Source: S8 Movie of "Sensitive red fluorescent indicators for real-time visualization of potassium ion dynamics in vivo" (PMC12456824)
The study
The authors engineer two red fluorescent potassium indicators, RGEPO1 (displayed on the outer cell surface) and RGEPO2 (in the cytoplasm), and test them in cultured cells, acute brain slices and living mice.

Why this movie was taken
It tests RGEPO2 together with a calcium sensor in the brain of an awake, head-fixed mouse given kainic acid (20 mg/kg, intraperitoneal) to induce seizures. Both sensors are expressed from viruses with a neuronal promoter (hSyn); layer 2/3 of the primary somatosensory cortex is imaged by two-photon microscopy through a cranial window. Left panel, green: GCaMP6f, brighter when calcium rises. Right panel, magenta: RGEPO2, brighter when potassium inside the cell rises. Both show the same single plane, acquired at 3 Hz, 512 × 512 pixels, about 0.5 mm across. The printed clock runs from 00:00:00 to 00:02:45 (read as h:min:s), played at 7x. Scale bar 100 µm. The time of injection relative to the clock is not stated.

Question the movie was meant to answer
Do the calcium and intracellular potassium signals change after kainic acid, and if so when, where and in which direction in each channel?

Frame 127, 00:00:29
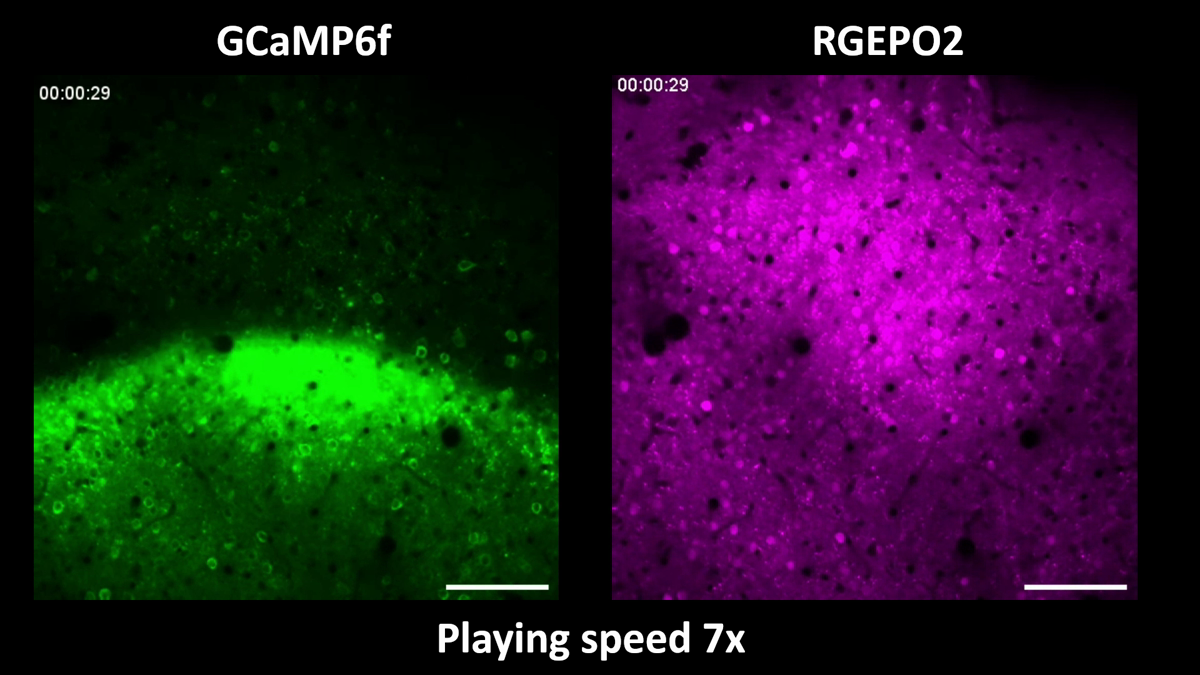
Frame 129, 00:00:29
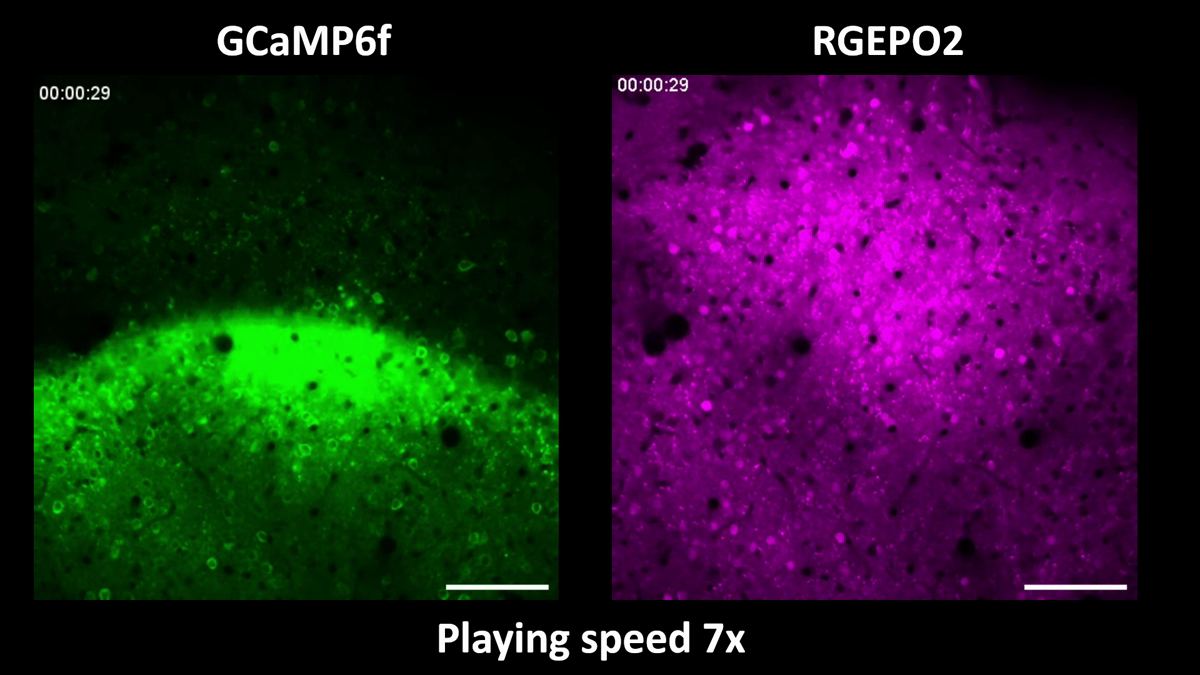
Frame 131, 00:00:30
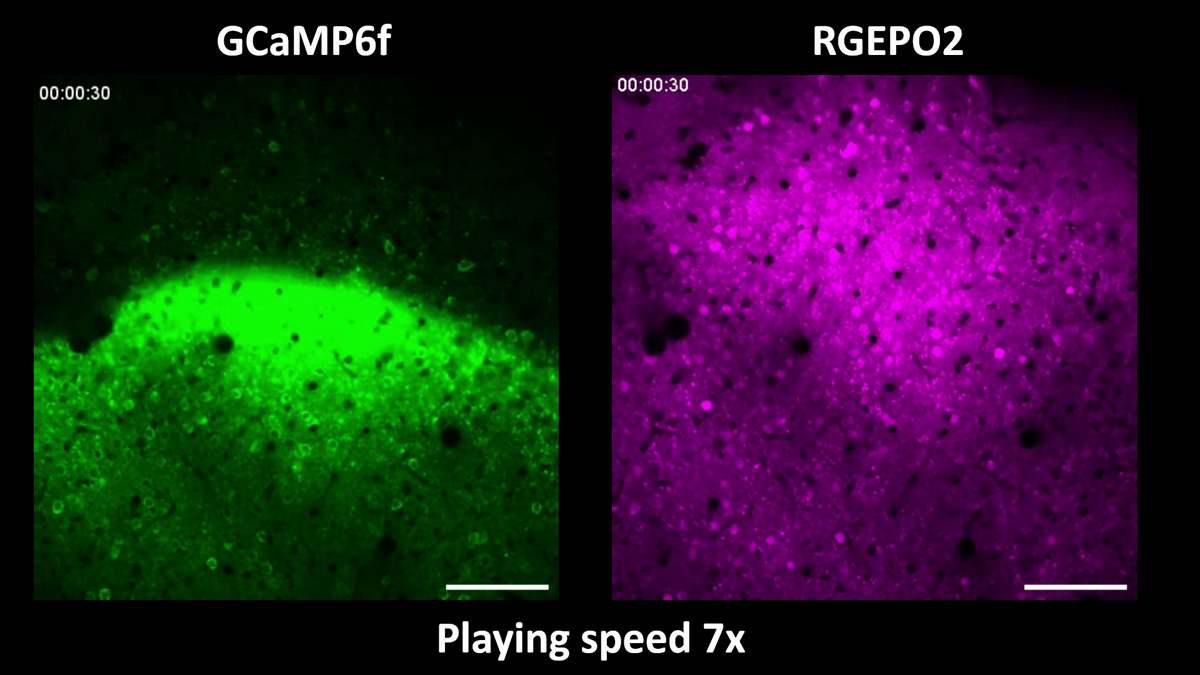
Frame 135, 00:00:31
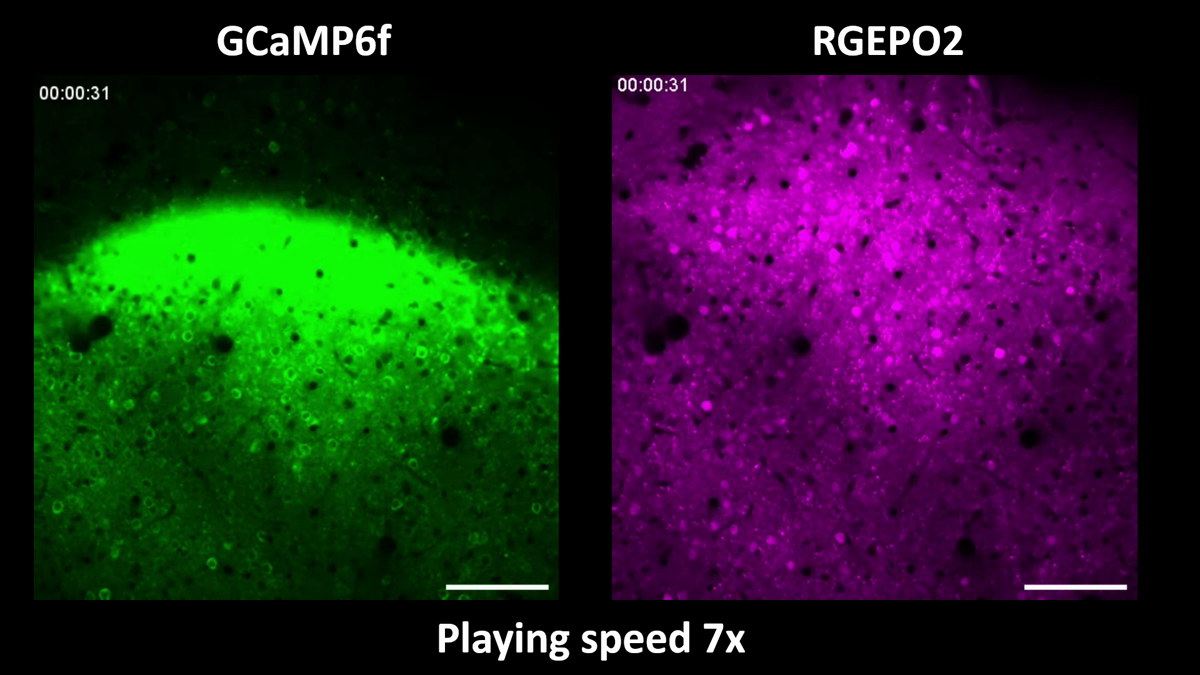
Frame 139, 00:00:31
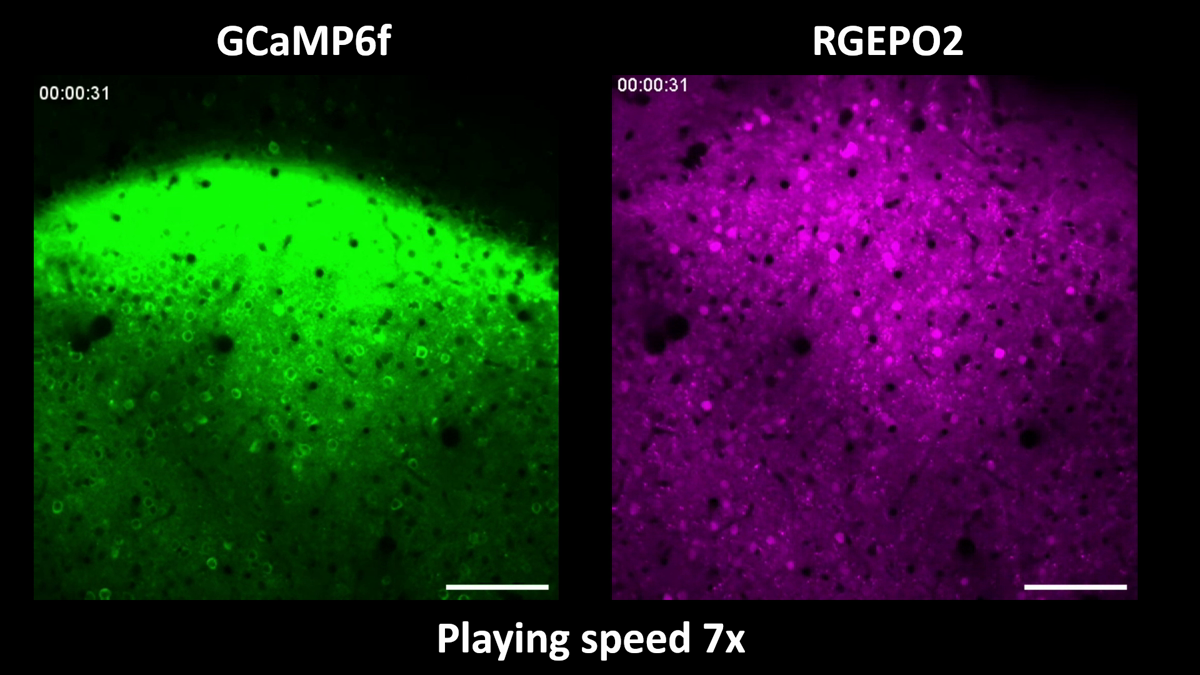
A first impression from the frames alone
The kainate-associated event is a slow regenerative wave resembling spreading depolarization, not an evident synchronous seizure. Seen: one curved calcium front crosses neuropil and somata at a nearly steady 3-4 mm/min, leaves prolonged elevated calcium, and is followed by near silence, with no synchronous discharge before it. Established: this speed and sequence are typical of spreading depolarization. Inference: the potassium response may therefore report a spreading depolarization rather than ordinary ictal firing, which changes how the sensor test is read.

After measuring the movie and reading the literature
Kainate wave is a spreading depolarization, already reported
The wave that crosses the mouse cortex in this movie moves at about 3.7 mm per minute, lights up nearly every measured cell and then quiets them, as a spreading depolarization does; the paper already says so, although it credits the first potassium-sensor drop to a seizure that is hard to see in this movie.

The test that would settle this, a DC or voltage recording, does not exist for this movie and cannot be run from pixels. What follows concerns one wave in one mouse, with one companion movie.

After kainate, a curved front of calcium sweeps across somatosensory cortex from the bottom of the field to the top. It moves at about 3.7 mm/min and keeps that speed in each third of its path. It recruits neuropil and 602 of 607 measured somata. Calcium stays several-fold raised for about a minute, after which cells sit at 40% of their earlier brightness, with sparse activity returning late. The first reader's description is right.

This is how a spreading depolarization behaves. A published awake two-photon study separates a seizure front at 421 um/s from a terminal spreading wave at 68 um/s; here it is 61. Systemic kainate ended in hippocampal spreading depolarization in 7 of 7 mice by DC recording. S7 repeats the wave at 3.4 mm/min, about twenty seconds after an obvious synchronous phase. Depolarization is inferred; 'regenerative' is untested.

The contrast with seizure is only half right. In the 25 s before the S8 wave, pairwise correlation is 0.17, against 0.74 in S7 and 0.006 by chance. The movie may simply begin too late.

The paper already gives the main reading: a 'spreading wave of depolarization', consistent with cortical spreading depolarization, mapped in Fig 7 and S31. The finding is not new.

One correction survives. The text gives the 52% RGEPO2 fall to seizure onset, with a separate wave afterwards. In S8 the half-fall follows local calcium in 580 of 602 somata and all 605 surrounds. Before the front, somata not yet reached step down by about 4% at 25 s (311 of 430), but their surround does not. That step coincides with a sudden focus change, where Fig 7E has a grey motion box; its average is flat at the 'Seizure' arrow.

Several results count against a wider claim. At the 25% level, 116 of 602 somata fall before calcium, so a small early fall in somata is not excluded. S31 shows RGEPO2 declining before the wave in two other mice. The sensor is slow in vitro (8.11 s), which could hide a brief ictal change. And it dims with acid, while depolarization waves acidify neurons, so how much of the fall is potassium is open.

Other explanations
1. Slow ictal wavefront (about 7%). For: kainate, calcium raised for about a minute. Against: about seven-fold slower than the published seizure front; no rhythmic population modulation at this frame rate, which could miss fast discharge; lowered activity afterwards.
2. Scan, focus, splice or display artefact (under 1% for the wave). Lateral shift within 0.3 px, opposite signs in two channels, repeats in S7. A real focus step does occur at about 25 s (top-band image correlation 1.00 to 0.73) and changes red values by a few per cent.
3. Acid, swelling or blood flow adds to the RGEPO2 fall (about 50% that it matters materially). For: fluorescence drops steeply with pH in Fig 3C, pKa 7.82 when bound; another paper notes that depolarization waves acidify neurons and that flow affects intensity readouts. Untested here.
4. SD with no preceding seizure in this mouse (about 10%). Cannot be tested from a 25 s lead-in.

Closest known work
Nearest: PMC12456824 (source, opened): names this wave as spreading depolarization; differs only in giving the RGEPO2 fall to seizure onset. What is left as new is that re-reading of one mouse, plus the measured speed.
PMC10809036 (opened, passages): awake layer 2/3 calcium imaging, PTZ, terminal spreading wave 68 um/s, 'purported' cortical SD. Different drug, no potassium sensor.
PMC8044138 (opened, passages): systemic kainate ends in SD in 7 of 7 mice, then suppression; hippocampal DC, no cellular imaging in the part read.
PMC11178854 (opened, passages): two-photon lifetime imaging, neuronal potassium falls in a calcium wave of about 2 mm/min; ischaemia, not kainate.
PMC13607438 (abstract only, not opened): PTZ seizures and multifocal SD.

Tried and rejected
Synchronous discharge before the S8 wave: only weak correlation (r 0.17), partly focus-related, by a measure that finds one in S7. Drift or red saturation as cause of the RGEPO2 fall: shift within 0.3 px, about 0.5% or less of red pixels saturated. RGEPO2 falling ahead of calcium: 116 of 602 somata at the 25% level and 19 of 602 at half-fall, but none of 605 surrounds; noise and the focus step can explain this, though a small real early fall in somata is not excluded. S7 red lag not used, because half-rise times split between a fast and a slow rise. Literature searches for kainate SD imaged in neocortex, or SD without seizure, gave no closer match.

